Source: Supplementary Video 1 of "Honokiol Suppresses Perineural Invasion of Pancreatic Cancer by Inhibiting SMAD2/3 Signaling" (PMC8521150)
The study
The authors examine interactions between pancreatic cancer cells and nerves, using a coculture of cancer cells with dorsal root ganglia (DRG), and test what a plant-derived compound, honokiol, and SMAD2/3 signalling do in it.

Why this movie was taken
It is part of the basic description of the coculture, to check whether the cells suit this kind of research; no drug treatment is stated. KPC cells are a primary line from a pancreatic tumour of a Kras/p53-mutant mouse; the DRG is from a newborn rat. In the described method, a drop of cancer cells and a DRG are placed about 2 mm apart and covered with Matrigel, which bridges them. Single grey-scale transmitted-light view, apparently without fluorescent markers. There are no labels; from the layout, the dark rounded body with fibres at upper left should be the DRG with its axons, and the dense mass at lower right the KPC cells. Frame interval, total duration and scale are not given.

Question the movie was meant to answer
How do the cancer cells and the DRG axons behave over time when cultured near each other?

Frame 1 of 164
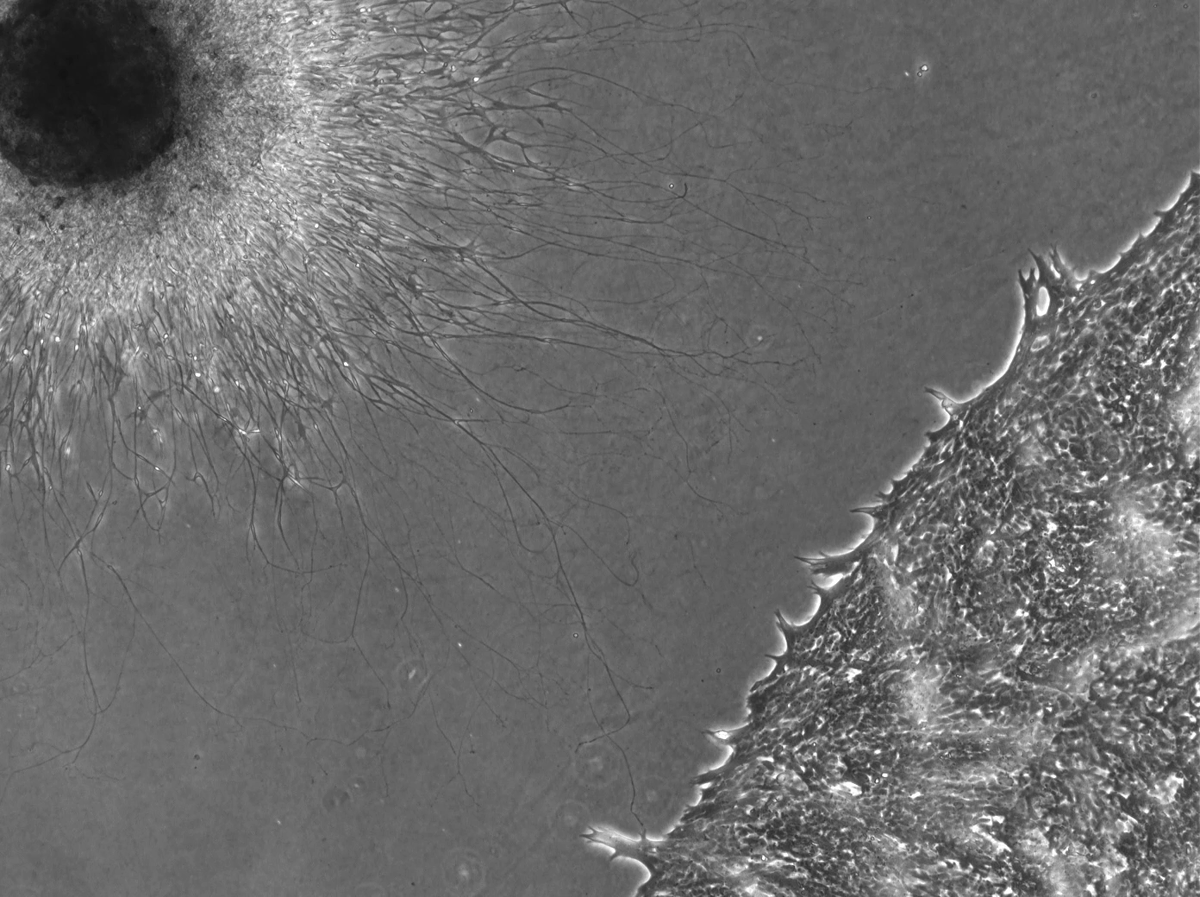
A dorsal root ganglion and a pancreatic cancer colony face each other across a shared Matrigel bridge, and the culture is already well established. The ganglion holds sensory neuron bodies, satellite glia, Schwann cells and fibroblasts, packed too thickly to transmit light. Explanted neurons regrow axons tipped by growth cones that read adhesion and soluble cues. Non-neuronal cells follow, and the dense halo of spindle-shaped cells aligned radially around the ganglion is probably Schwann cells and fibroblasts, though without markers I can't separate them. Beyond this halo, thin, branching axons run alone or in bundles far into the gap, and at least one appears to reach the tumour border already, beside a protruding cluster of cells.

The KPC cells form a crowded, cohesive mass. Their border bows inward between pointed cells that reach into the matrix, a shape suggesting tension along the edge between anchored, possibly leader-like cells. The gap contains axons but almost no cancer cells.

In other work, nerves and Schwann cells release factors that attract pancreatic cancer cells, while tumour cells release neurotrophic factors. The movie can show who advances, and whether cancer cells use axons as tracks; one frame can't show attraction, and no nerve-free control is visible.

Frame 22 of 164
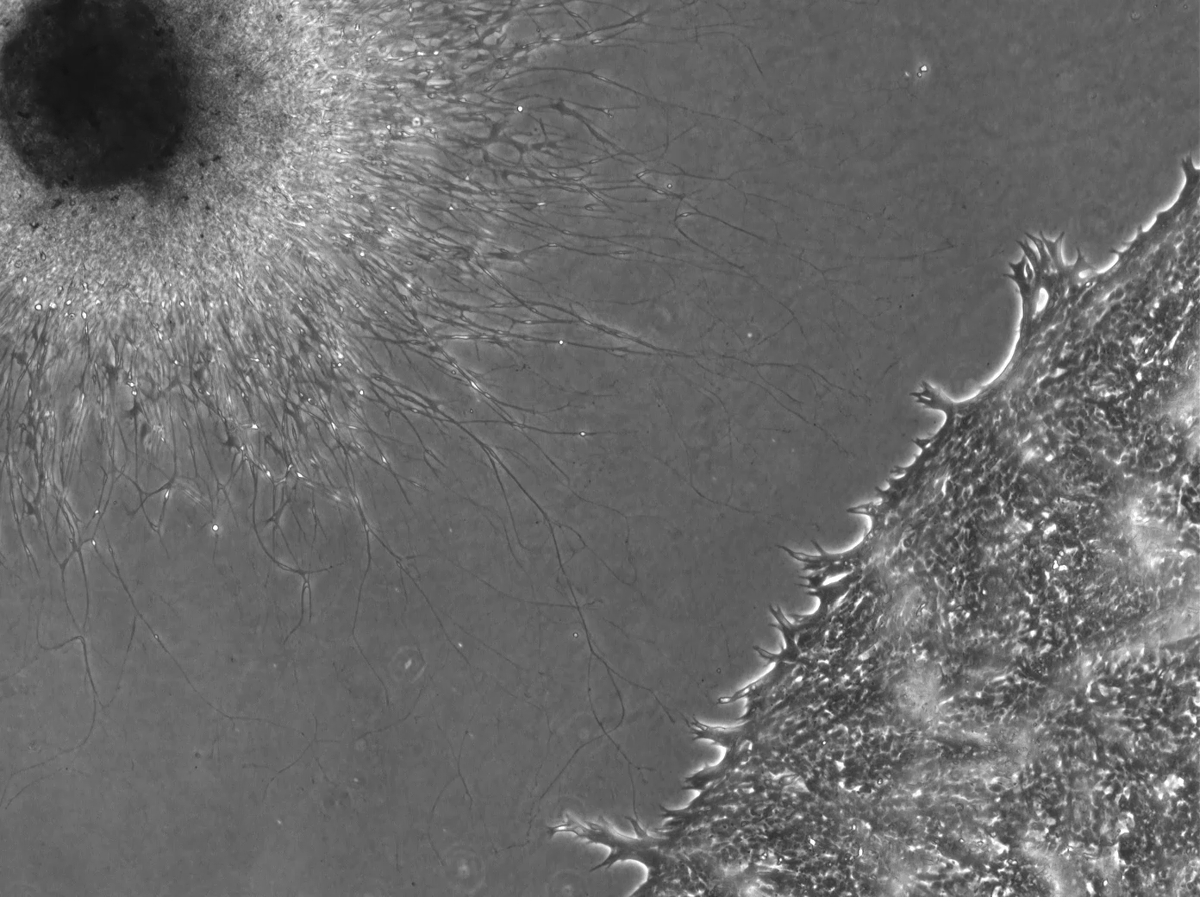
Both sides are advancing, but by different means. The ganglion is still expanding: its halo of spindle-shaped cells spreads outward and fills in between the fibres, and dark, elongated bodies now sit farther along some axon bundles. These are probably Schwann cells or fibroblasts migrating on the axons, with proliferation perhaps adding to their number. Small bright bodies that change between frames could be rounded dividing cells or dying ones.

Ahead of them, axons explore the gap. One now extends well toward the upper tumour border, and fine branches approach the lower one, while the connection near the lowest tumour cluster persists. In other work, growth cones pull on matrix and bundles straighten under tension.

The KPC sheet hardly shifts as a whole. Instead its border cells lengthen and fan out, most clearly in the upper and lowest clusters, while the edge between them remains concave. This favours local, leader-like protrusion. Points also form where no axon is visible, so axon contact doesn't seem necessary to start them, though soluble nerve cues remain possible.

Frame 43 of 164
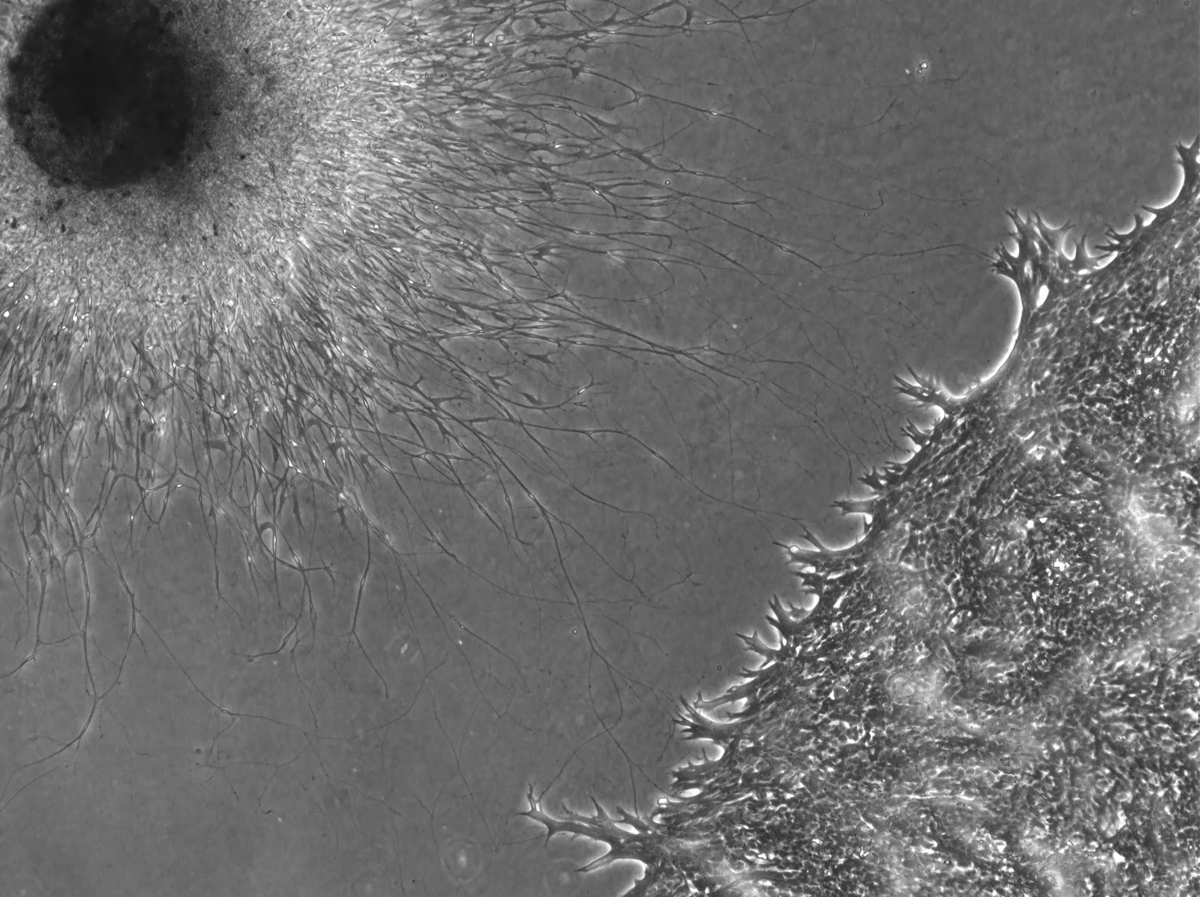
The gap is closing from both sides, with axons now meeting the tumour's leading cells at several places. The axon that was heading for the upper cluster has reached its tips, another runs to a mid-border point, and fine axons touch the lower border. In the lowest cluster, the foremost cancer cell has stretched farther outward, and a thin axon meets it just behind its tip. That would suit contact guidance, but single cells have not yet moved along axons.

The KPC border still advances as multicellular points, which are longer and more branched, with new ones between them. The deep bay between two upper clusters barely moves, so tension along its edge, or weak adhesion there, probably restrains those cells.

Meanwhile, the ganglion's spindle cells steadily fill spaces between fibres, and thicker strands extend along its flanks as well as toward the tumour. The outgrowth is therefore not exclusively tumour-directed; regeneration and migration on axons could explain much of it. The ganglion body has itself moved toward the gap by roughly a tenth of its width since the start, while debris in the gap stayed put, so its own outgrowth may already be pulling on it.

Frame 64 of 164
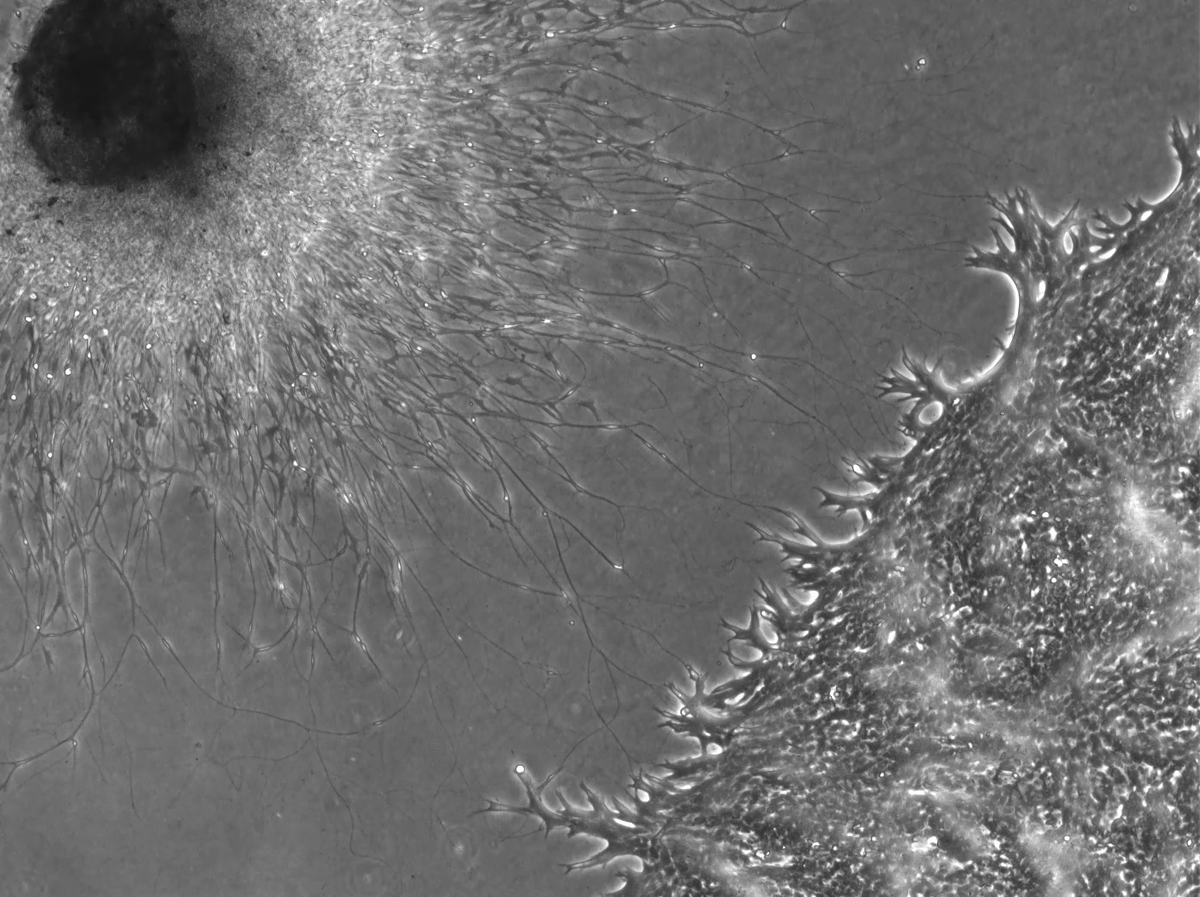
KPC cells are now lining up on some of the axons that reach them, and linking their protrusions to each other. At the mid-border, a short spike turned toward the incoming axon and now runs into it without a visible break, the clearest sign so far of contact guidance. In the upper cluster, a second axon has met another tip. The lowest cluster behaves differently: its cells sent one short process up the axon that touched them, but its two longer arms push off at an angle, with no axon visible at their tips. Contact can therefore align a cell without setting the group's main course. The leader of the ganglion-facing arm has rounded up, probably to divide. The other arm's leader appeared cut off for a moment, then rejoined; none has left to travel along a nerve.

Elsewhere, neighbouring points have joined at their tips, enclosing small islands of cell-free matrix below the deep bay and along the lower border. Cell-cell adhesion probably lets border cells bridge these gaps. Even the bay's lagging edge now sprouts a few small spikes.

On the ganglion side, spindle cells, probably Schwann cells or fibroblasts, sit farther out on the axon bundles. Small rounded bodies dot many fibres; these may be dividing or dying cells.

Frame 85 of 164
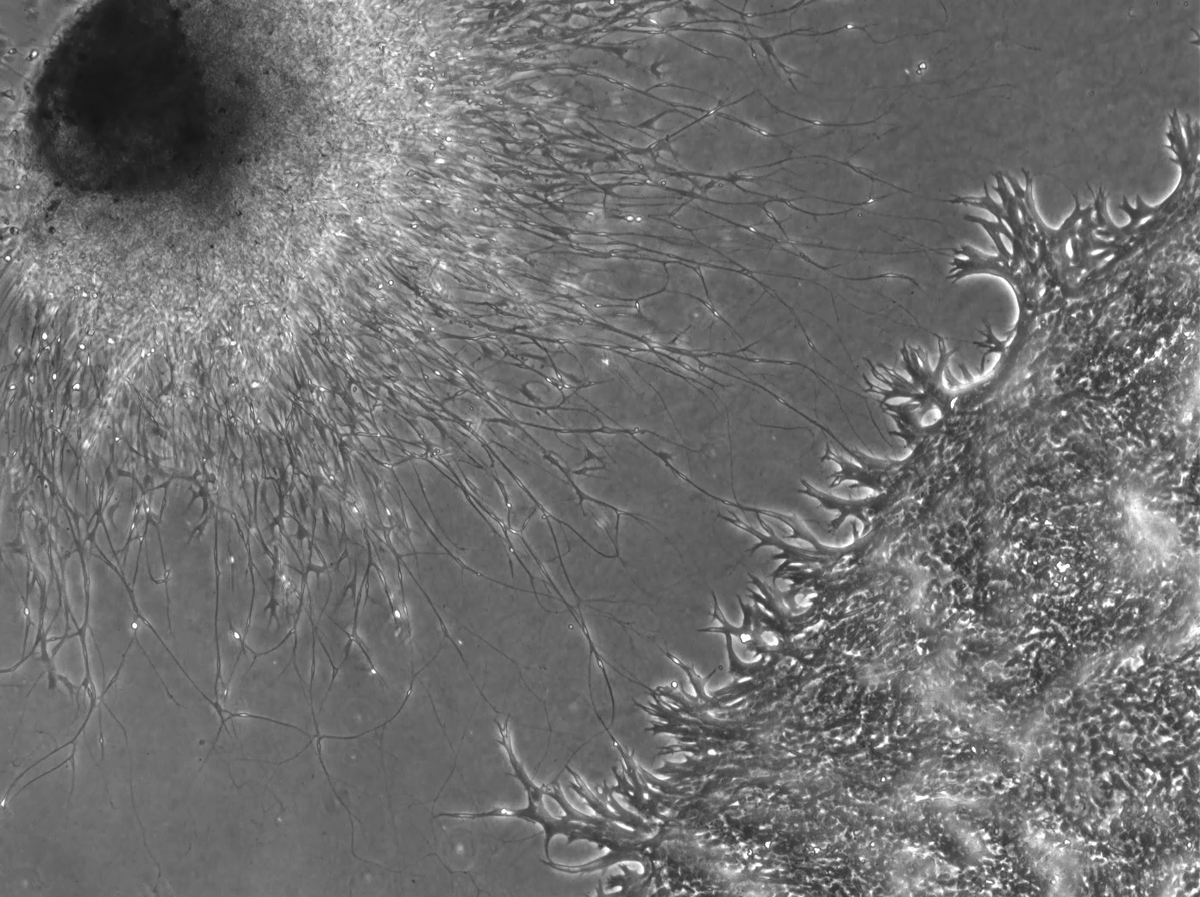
The KPC leaders are dividing without giving up the front. In the lowest cluster, the rounded leader of the ganglion-facing arm split in two and its daughters spread out again in line; the leader of the outward arm then did the same, and a cell farther back on that arm has just divided. Proliferation at the tip, as well as stretching, probably lengthens both arms. The arms diverge at a steep angle, so cells can choose different paths within one group, though both stay attached.

In the deep bay, an axon has reached the spikes on the edge, which have become a small branched protrusion with one branch lying along that axon. The spikes were there before the axon, so contact did not start this leader but may steer it. A bundle running to the lower border has thickened, probably as axons bundle or spindle cells arrive, and a KPC tip now meets its end. Some enclosed islands shrink behind the tips.

The ganglion's dense zone pushes out radial tongues on its flank, yet behind the ganglion, on the side away from the tumour, sparse flat cells on open ground have come into view. The ganglion body has moved toward the gap by about a fifth of its width since the start, and the dense zone beside it has shifted about as far, so the tissue is moving as a mass, perhaps pulled by its outgrowth.

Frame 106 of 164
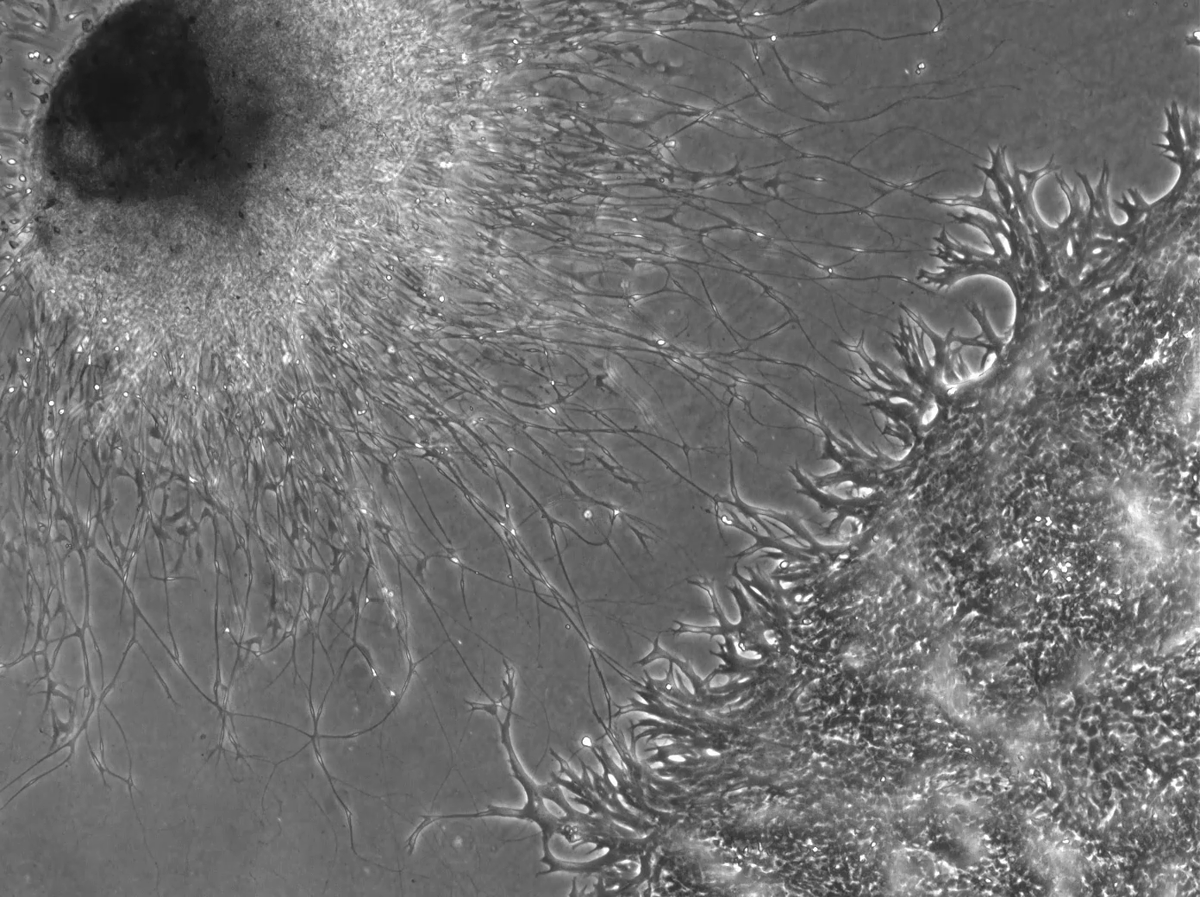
The KPC cells are speeding up while staying attached: the ground they gain over equal stretches of the movie has roughly tripled since the first one. In the lowest cluster, the ganglion-facing arm has lengthened and thickened, and its tip forks where a fine axon crosses it. Behind it, the stalk still joins the mass, so this looks more like collective invasion than escape of single cells. The outward arm reached an axon, grew across it, and bends only beyond it, so contact alone does not set the path.

The deep bay is being bridged from within. One branch of its protrusion, lying along the axon, has joined cells from the lower flank, while the other branch reaches toward the upper flank. The rest of the back edge stays put, so a single leader releases what the edge restrains.

At the mid-border, the strand joining axon and tumour has thickened, and a second axon meeting it is now thickening from the tumour end outward. Nearby, a spindle cell has left its axon and extends toward the next KPC point, so ganglion-derived cells are crossing the gap too.

The ganglion body has moved tumour-ward by about a quarter of its width. Its rear edge is now sharp, with scattered flat cells behind, consistent with traction from the outgrowth ahead.

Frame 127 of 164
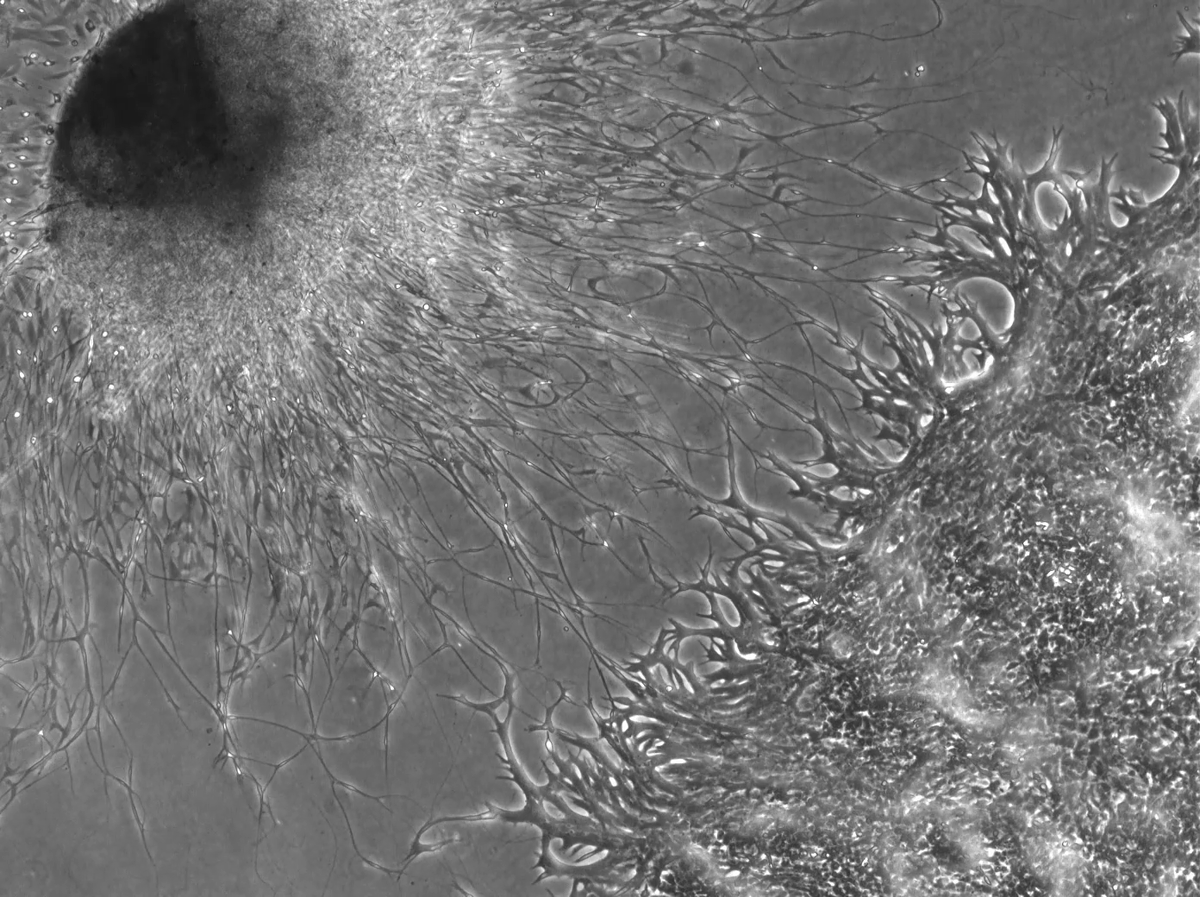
The KPC cells and the ganglion's outgrowth are moving from scattered contacts to joined strands across the gap. At the mid-border, the thickening that began at the tumour end has now spread along the whole second axon. That direction makes cancer cells using the axon as a track the likeliest reading, though a Schwann cell could still share the strand. Beside it, the spindle cell coming from the ganglion has touched a KPC point. In cervical cancer cocultures, Schwann cells likewise reach the cancer cells before these move out (PMC7000531).

In the lowest cluster, one prong of the ganglion-facing fork has met a strand of elongated cells from the ganglion and is now continuous with it; the other prong is still free. The outward arm's tip has branched and reached another thin fibre. Neither arm has detached.

The deep bay's mouth is now all but sealed: the upper branch of its own protrusion grew across to the upper flank, and a cell near its tip rounded up on the way, probably to divide. The rest of the back edge hardly moved, so the bay closed from within.

The ganglion body has moved tumour-ward by about a third of its width. Stretched strands hold its rear corner while the dense zone spreads ahead, so the expansion is lopsided rather than radial.

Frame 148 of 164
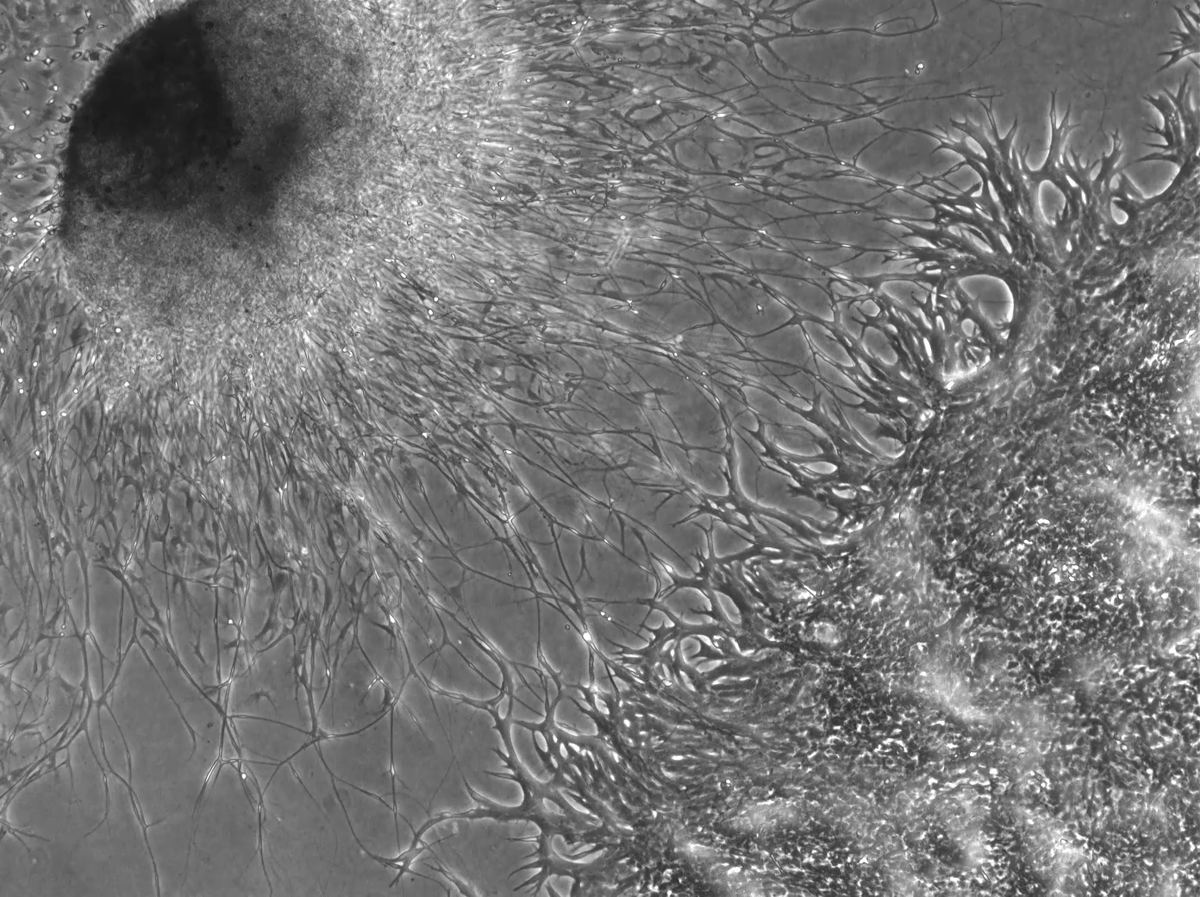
The ganglion and tumour are now becoming one network, as contacts gain cells and thicken into continuous strands. In the lowest KPC cluster, the second prong of the ganglion-facing arm has also reached a strand from the ganglion, and a neighbouring point has sent a side branch into the arm, closing off smooth openings between them. The outward arm remains curved, but several fibres now converge on its tip. Where cancer cell gives way to axon or Schwann cell can't be told without markers, so nerve-guided invasion remains likely rather than shown.

The mid-border strand persists, curved but still attached, so that junction is stable. Around it, spindle cells and fibres have filled much of the remaining gap, including the open loops among the axons nearer the ganglion.

KPC cells also sprout new spikes from the lowest cluster, and the upper cluster lengthens tips into matrix with few visible axons, so invasion isn't solely contact-driven. The sealed deep bay is now split into chambers: the smaller ones fill with cells while the largest, against the unmoving back edge, stays open. The ganglion body keeps creeping tumour-ward.

